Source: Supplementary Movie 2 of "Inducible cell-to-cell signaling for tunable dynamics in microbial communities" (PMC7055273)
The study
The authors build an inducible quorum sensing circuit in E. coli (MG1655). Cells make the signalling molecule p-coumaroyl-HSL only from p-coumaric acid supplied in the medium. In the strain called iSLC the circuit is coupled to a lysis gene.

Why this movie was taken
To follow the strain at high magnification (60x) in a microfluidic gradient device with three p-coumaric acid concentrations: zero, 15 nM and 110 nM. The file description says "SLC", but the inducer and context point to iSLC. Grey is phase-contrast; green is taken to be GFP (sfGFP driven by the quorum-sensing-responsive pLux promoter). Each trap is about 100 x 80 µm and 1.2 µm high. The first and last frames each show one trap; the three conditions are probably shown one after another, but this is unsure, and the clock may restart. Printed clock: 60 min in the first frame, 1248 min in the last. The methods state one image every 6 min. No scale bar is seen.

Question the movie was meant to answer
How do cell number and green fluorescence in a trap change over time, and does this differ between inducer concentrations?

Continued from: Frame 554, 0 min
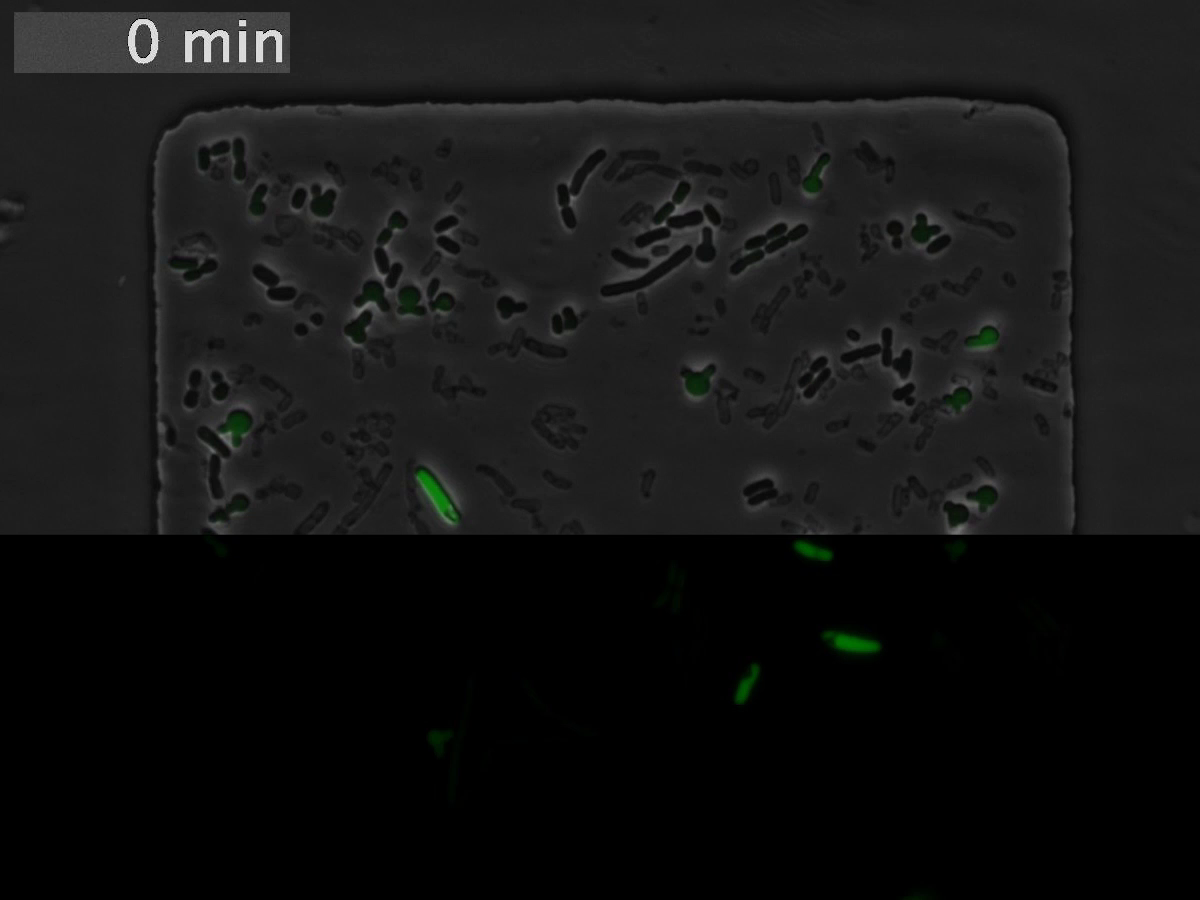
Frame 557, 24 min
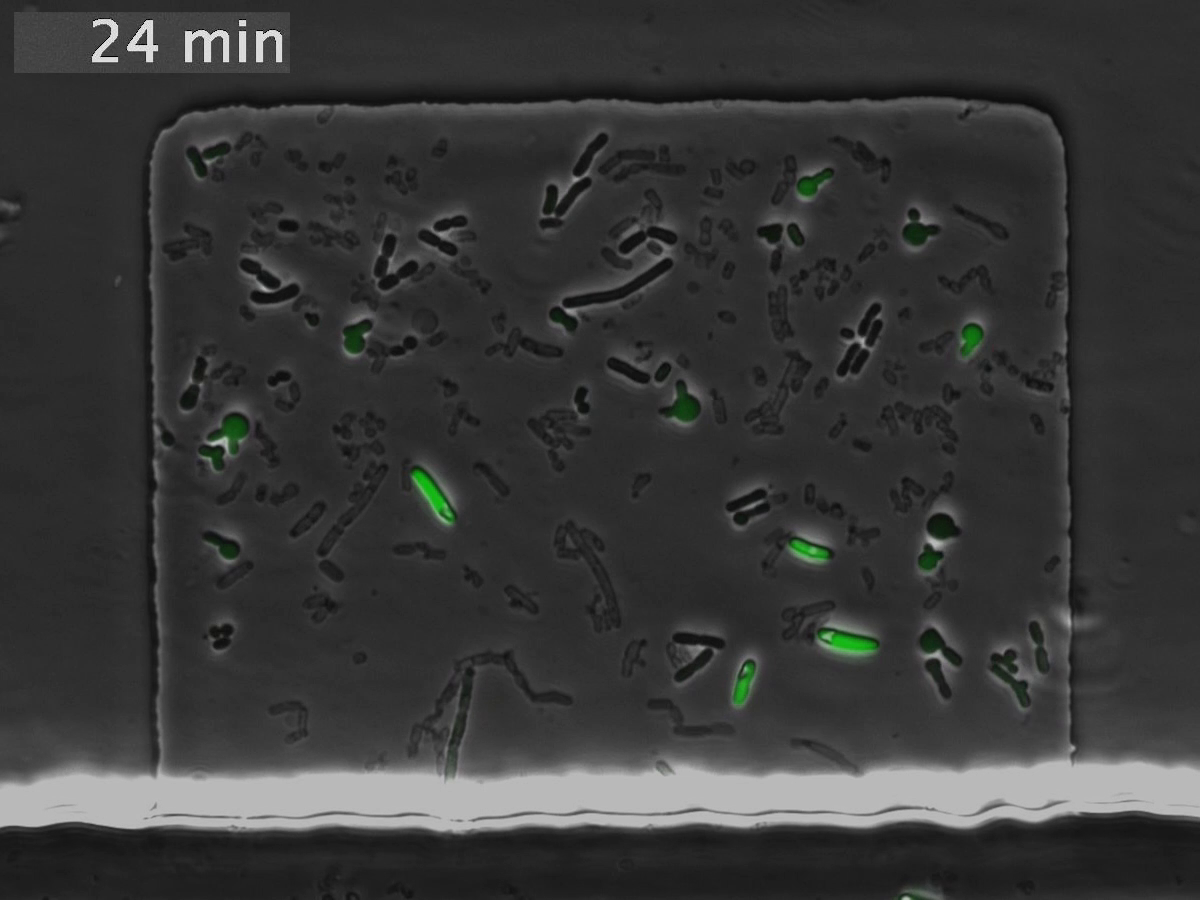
The population is still losing cells faster than it replaces them, so this is the tail of a lysis rather than a recovery. Of a small group of dark rods near the channel at 12 min, only two stay intact at 24 min, with pale ghosts between and beside them. Wall failure can thus kill within minutes, and those rods showed little GFP and no obvious ballooning first. Other cells fail more slowly: rods by the side wall near the channel develop bulges, several older spheres persist with their GFP, and a cluster nearer the closed end loses most of its spheres.

Lysis continues even though the cells are sparse. Ample p-coumaric acid may let few cells make enough p-coumaroyl-HSL, or lysis protein made earlier may still be acting.

The brightest rods neither grow nor divide. Pale gaps at some of their poles suggest retracted cytoplasm, so they are probably damaged or arrested. A few paired rods and one filament remain as possible founders.

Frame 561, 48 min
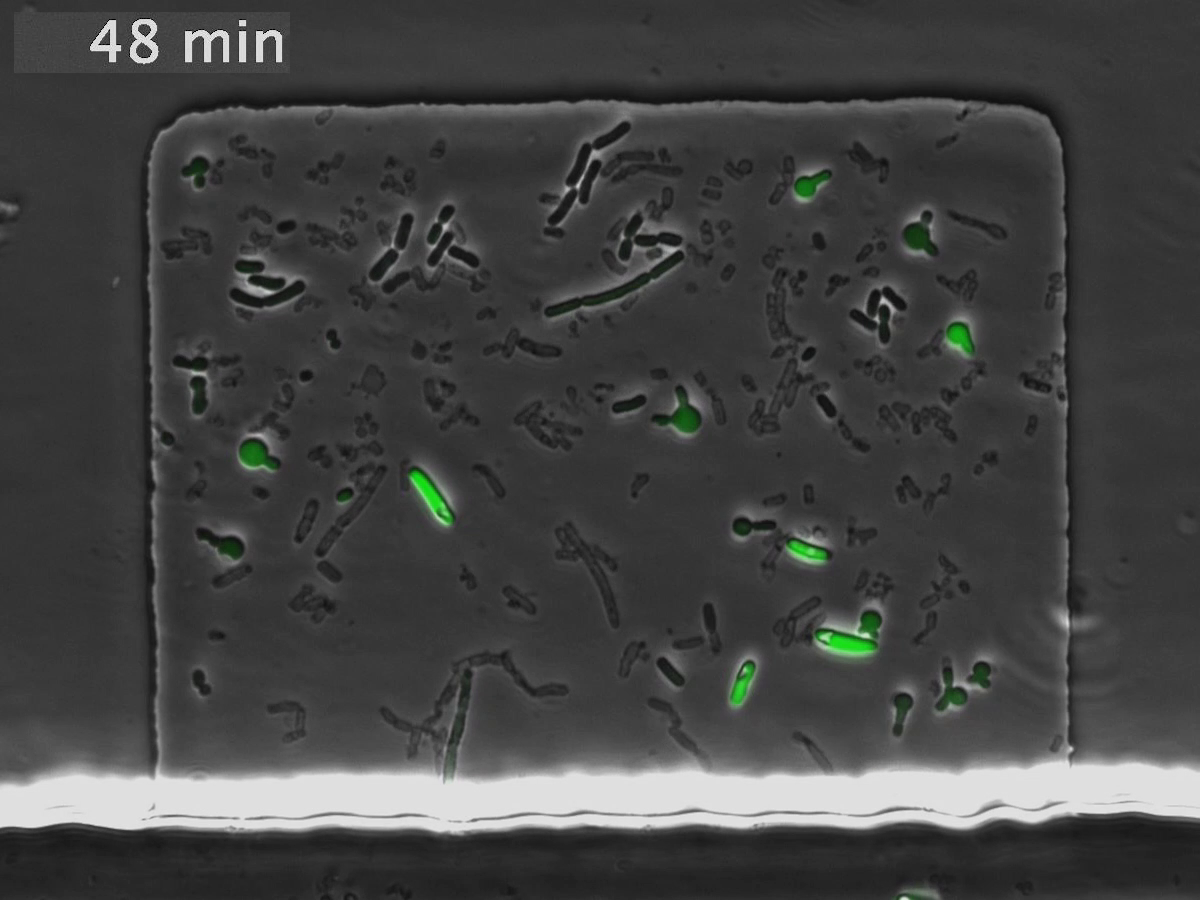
The population now splits in its fate: a few founders start regrowing at the closed end while lysis continues toward the channel. Dim rods at the closed end lengthen and divide, with one group beginning a small aligned colony. The filament beside it lengthens and becomes constricted at several points, so division may be starting, and it has gained faint GFP. The circuit is therefore probably turning on even in a cell that still grows.

Nearer the channel, a large sphere bursts to debris by 36 min, and bulging rods round up further with their GFP. The two rods I called intact at 24 min lengthen or constrict by 36 min, then lose contrast by 48 min and appear to be leaking or dying, so growth continues almost until the envelope fails. A GFP-rich sphere nearer the closed end also becomes a pale round ghost, so regional protection is incomplete.

Survival where p-coumaroyl-HSL should be best retained suggests that cell history or expression differences, rather than signal retention alone, decide who lives. The brightest rods still do not grow.

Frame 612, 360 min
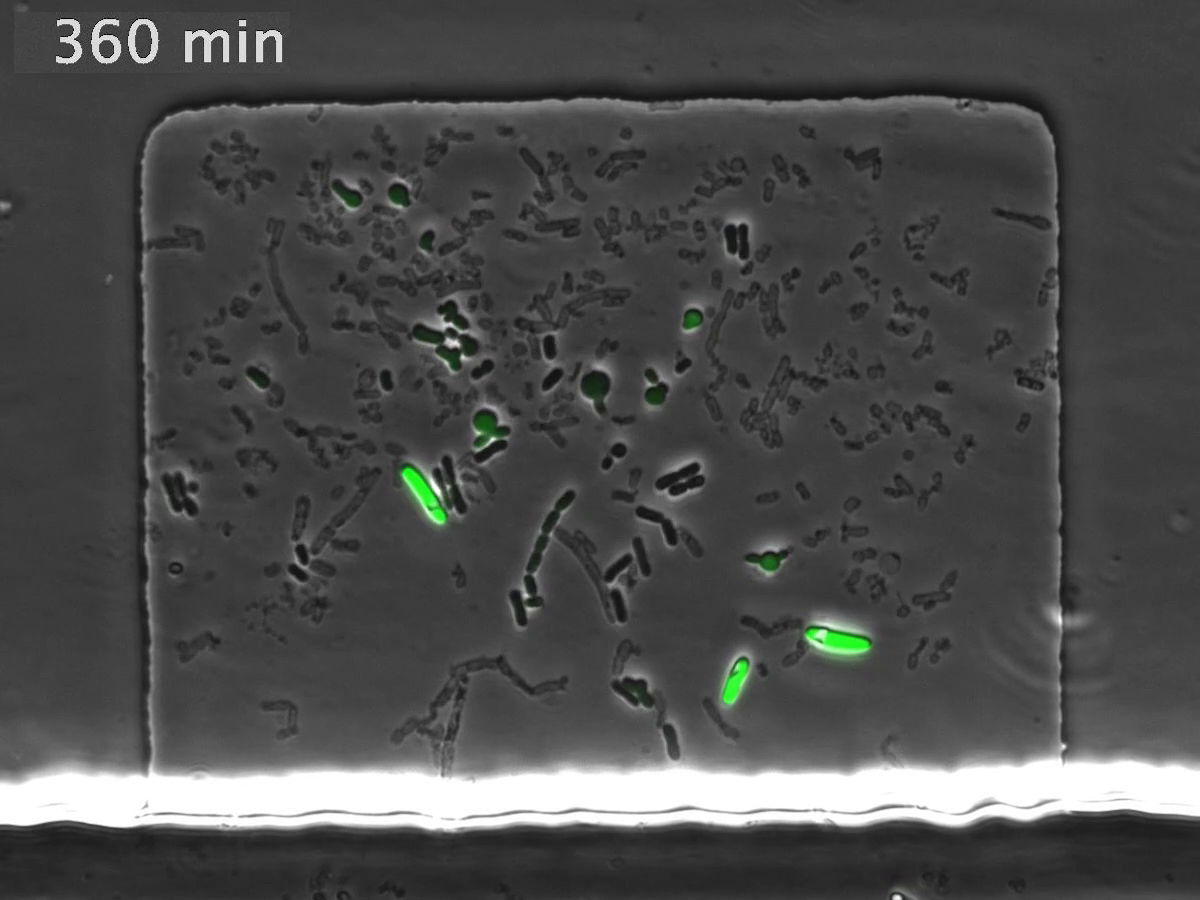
At 110 nM, the population keeps dividing but lyses about as fast as it grows, so it never refills the trap. The closed-end founders mostly fail: the constricted filament is a ghost by 60 min, just after gaining faint GFP. Intact cells fall to a low near 144 min. Descendants of a nearby group then build a compact colony of a few dozen dim rods in mid-trap by 252-276 min. Many of these gain GFP and balloon by 324-348 min, and by 360 min mostly ghosts and GFP-bearing spheres remain there. A long filament intact at 276 min is a ghost by 300 min.

The intact rods now lie mainly nearer the channel, which fits better signal clearance there and weakens my earlier argument from closed-end survival. The 15 nM trap regrew to about half full within three hours of its first collapse, whereas cells here never cover a tenth of the trap. Ample inducer probably lets even a small colony make lethal p-coumaroyl-HSL, replacing trap-wide cycles with staggered local lysis. Some rods still die with little GFP, so lysis may need only modest induction.

One very bright rod disappears by 240 min; the other three remain without growing, consistent with arrest.

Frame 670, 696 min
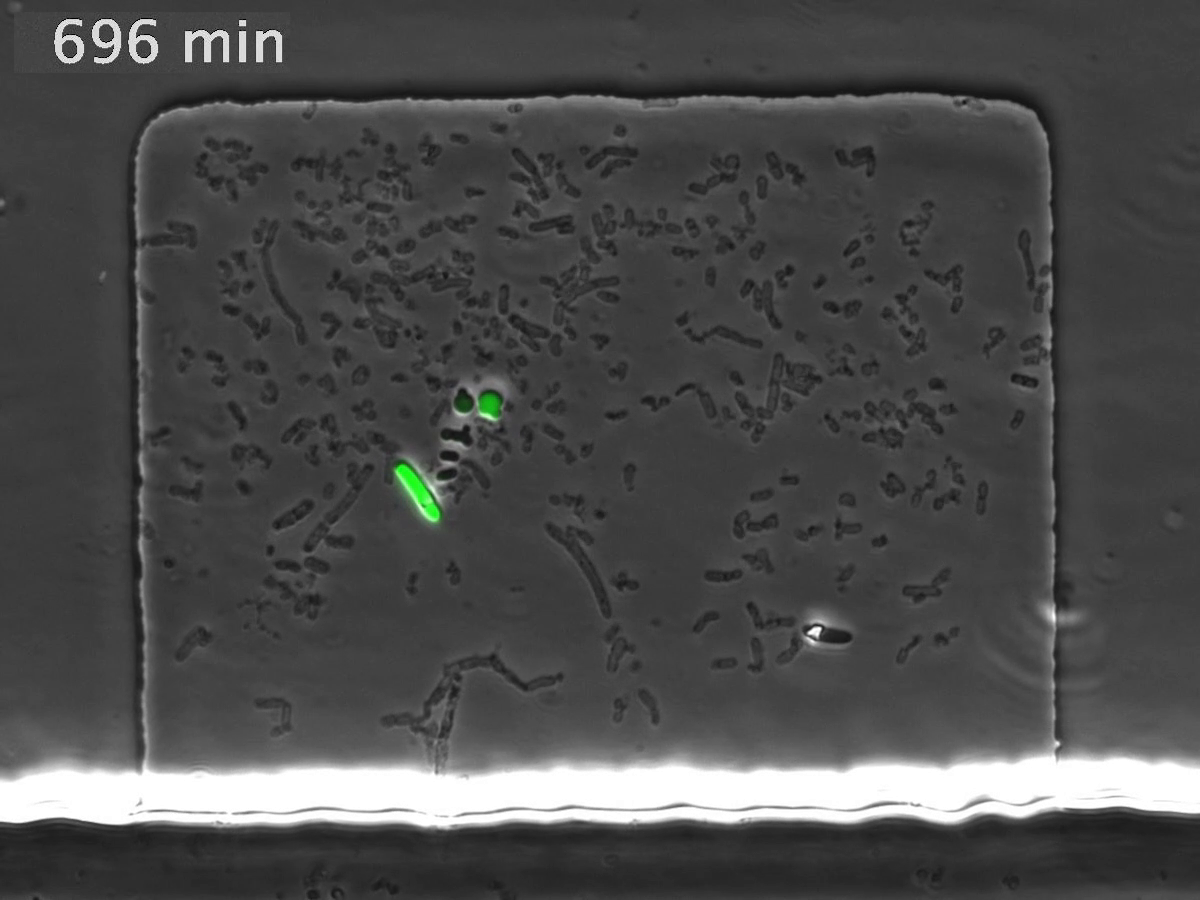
At 110 nM, lysis now outpaces division and the population nearly dies out. Many of the dozens of intact rods are ghosts by 468 min, including most near the channel, though some may have washed out. Small groups deeper in the trap divide a little longer, then bulge or become ghosts. This argues against my suggestion that clearance near the channel protects cells.

By 588 min only one or two intact cells remain beside a GFP-bearing sphere. One of them divides, and its descendants form a short row by 696 min, yet one neighbour has already ballooned with GFP. Lysis among so few cells suggests that ample inducer lets cells trigger the circuit almost alone, or that they inherit lysis protein.

Two very bright rods abruptly lose GFP, one between 492 and 516 min and one between 624 and 636 min. Each leaves a dark body at first; the first body is gone by 588 min, while the second stays. Their membranes probably became leaky without bursting, so arrest here seems to end in death. The third remains bright without growing.

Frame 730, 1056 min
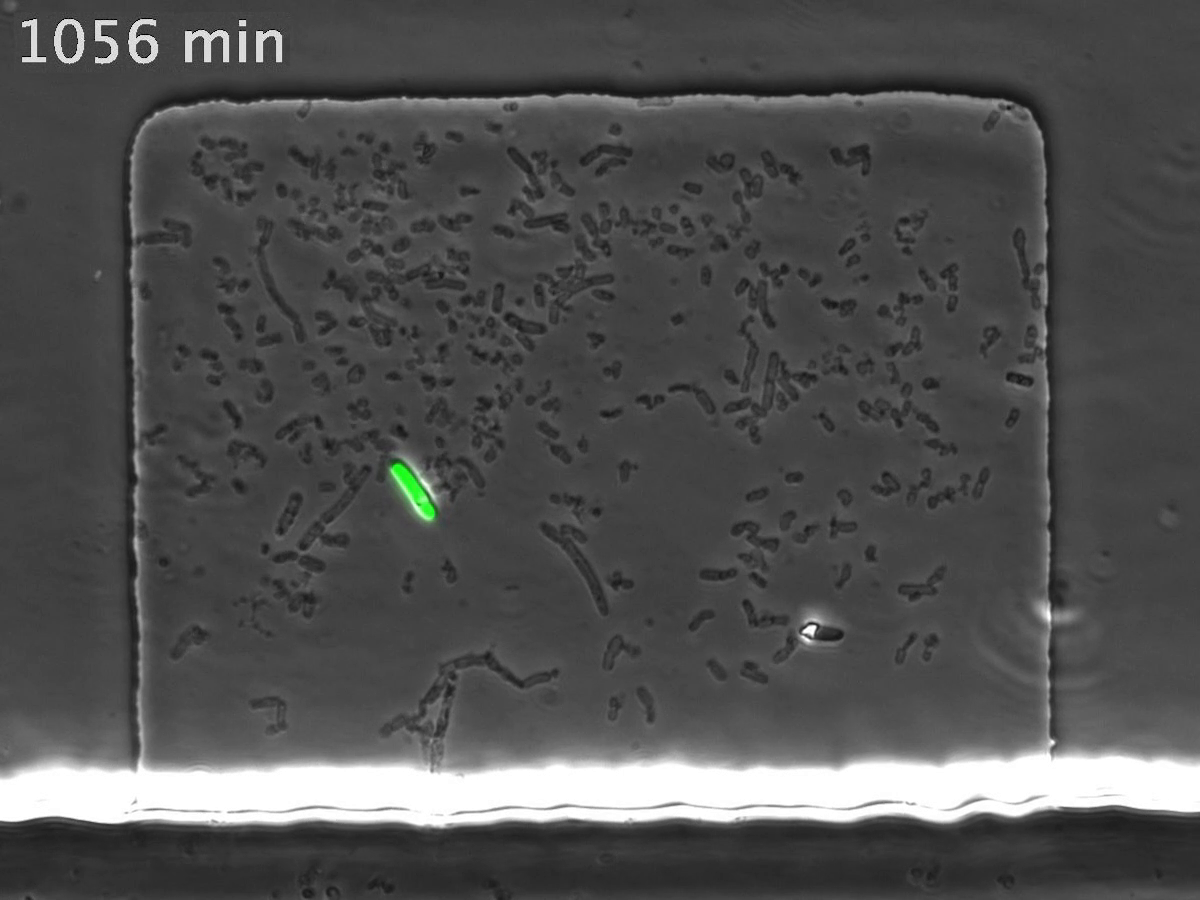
The population at 110 nM goes visibly extinct as the last dividing lineage lyses. The row of dim rods never becomes a colony: by 768 min the darker ballooned cell is gone and the rod beside the brightest cell is swelling with GFP. A lobed neighbour still recovers enough to divide, giving two rods by 816 min and about three by 840 min. These turn faintly fluorescent, at least one becomes a ghost by 888 min, and the last, lobed cell has lost its dark body by 912 min. The two GFP-filled spheres vanish separately, one by 960 min and the other by 996 min, and debris appears where they stood, so they probably burst.

GFP newly appears in cells that had looked dim, which favours fresh pLux activity over inherited lysis protein alone. Such sparse cells may respond to their own p-coumaroyl-HSL, although signal arriving from elsewhere in the device is possible.

By 1056 min only ghosts, the non-growing bright rod and the dark, GFP-depleted one remain. The bright rod evidently still retains protein, but nothing shows that it is viable. Unlike the 15 nM trap, this one leaves no visible founder for another cycle.

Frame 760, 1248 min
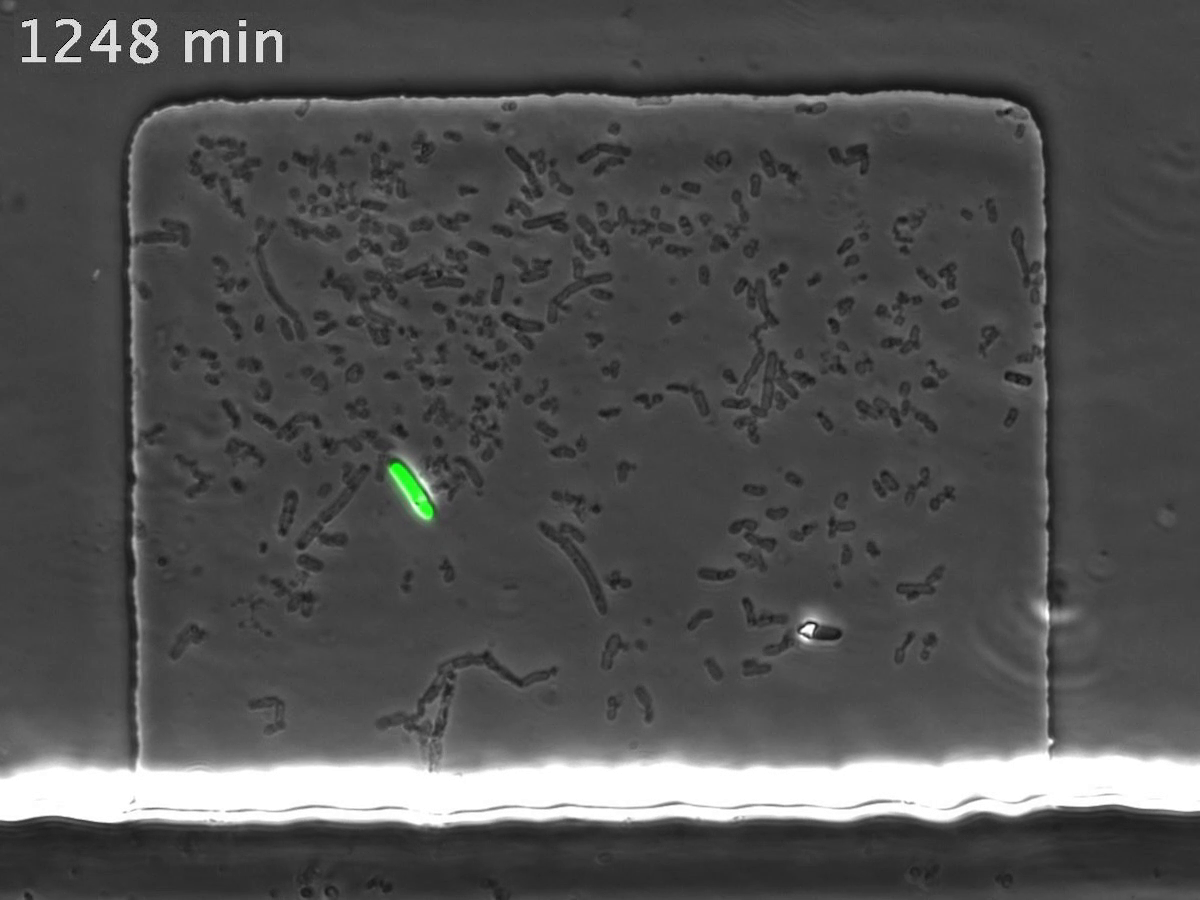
At 110 nM the extinction holds: no cell visibly grows, divides or newly switches on GFP over more than three hours. Survivors at 15 nM could refill much of their trap in a similar time, so any viable founder here should have shown itself. Ghosts only shift, and a few loose ones disappear, as expected for empty envelopes carried by residual flow. The bright rod keeps its GFP and size, and the GFP-depleted rod keeps its dark body; both are probably dead or permanently arrested. A darker body at the side wall, which I had not listed, is equally inert.

The three traps thus contrast a packed, low-GFP population at zero inducer, repeated lysis and regrowth at 15 nM, and population loss at 110 nM. High inducer probably lets sparse cells make enough p-coumaroyl-HSL to keep lysing, removing the low-signal window that recovery needs. However, this is one trap per condition with different starting densities. In the study's low-magnification movie, five of 14 traps at 110 nM still hold clustered cells at the end, so extinction is common at this dose but not certain.

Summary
These E. coli convert p-coumaric acid into p-coumaroyl-HSL, which activates GFP through pLux and the coupled lysis gene. Once enough signal builds up, cells brighten, many balloon as their walls fail, and they burst or become ghosts. Signal loss should then let survivors regrow.

Three traps are shown in turn, each with its own clock. At 0 nM, the population stays packed to 1254 min with low, patchy GFP; a ghost patch at the closed end and some swollen cells suggest leaky circuit activity.

At 15 nM, lysis is under way at 60 min and leaves only about a tenth of the trap covered by 192 min. A few survivors refill it by 516 min. Lysis returns, with cell cover lowest near 684, 996 and 1236 min, and regrowth is under way at 1260 min. Gaps of about 490, 310 and 240 min shorten as the preceding collapse becomes shallower, which suggests that the number of survivors sets the delay.

At 110 nM, cells are sparse and lysing at 0 min. They divide into small colonies by about 276 min, but most are ghosts by 468 min. The last dividing lineage is lost by 912 min, and nothing regrows by 1248 min.

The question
Cell number and GFP do differ between the three doses. At 0 nM, cell cover stays at about 0.7-0.95 of the trap and GFP drifts without trap-wide pulses. At 15 nM, GFP peaks near 96, 624, 940 and 1180 min and cell cover falls after each peak, to about 0.11, 0.57, 0.65 and 0.48. GFP is low during early regrowth and concentrates in ballooning cells. At 110 nM, cell cover never reaches 0.1 and falls to no visibly growing cell; GFP appears in scattered swelling cells without a trap-wide rise.

A related lysis circuit oscillated without its quorum genes, probably through plasmid amplification (PMC2912849). The steady 0 nM trap argues that cycling here needs the inducer. This movie shows one trap per dose with unequal starting densities. The study's low-magnification movie, with 14 traps per dose, supports the trend: all traps at 0 nM and 15 nM remain populated, but at 110 nM five still hold clustered cells at the end. Extinction at 110 nM is therefore frequent, not universal.

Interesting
1. At 110 nM, nearly isolated cells still lyse, some after newly gaining GFP. They may respond to their own signal, or to signal from elsewhere in the device. The observation is firm, the cause uncertain. Isolated producers and synthase-deficient receivers under fast flow, with or without added signal, would separate these.

2. A few very bright rods never visibly divide, at every dose. At 15 nM, the corner rod's GFP about doubles between 708 and 1260 min, and a non-dividing pair at 0 nM about doubles between 582 and 1062 min, so they probably still make protein while arrested. Two at 110 nM abruptly lost GFP by 516 and 636 min, leaving dark bodies, probably as their membranes leaked. I am confident of the arrest, unsure of viability. Propidium iodide, a membrane-potential dye and regrowth in inducer-free medium would test this.

3. Many cells balloon at mid-cell or near a pole and hold GFP for an hour or more, whereas others become ghosts within 12 min with little GFP. Lysis may take two routes, perhaps depending on division stage or lysis-protein dose; in a related circuit, cells short of wall precursor lyse during septation (PMC2912849). The difference is clear, the explanation a guess. Tagged FtsZ, a fluorescent D-amino acid and a lysis-protein reporter could test it.

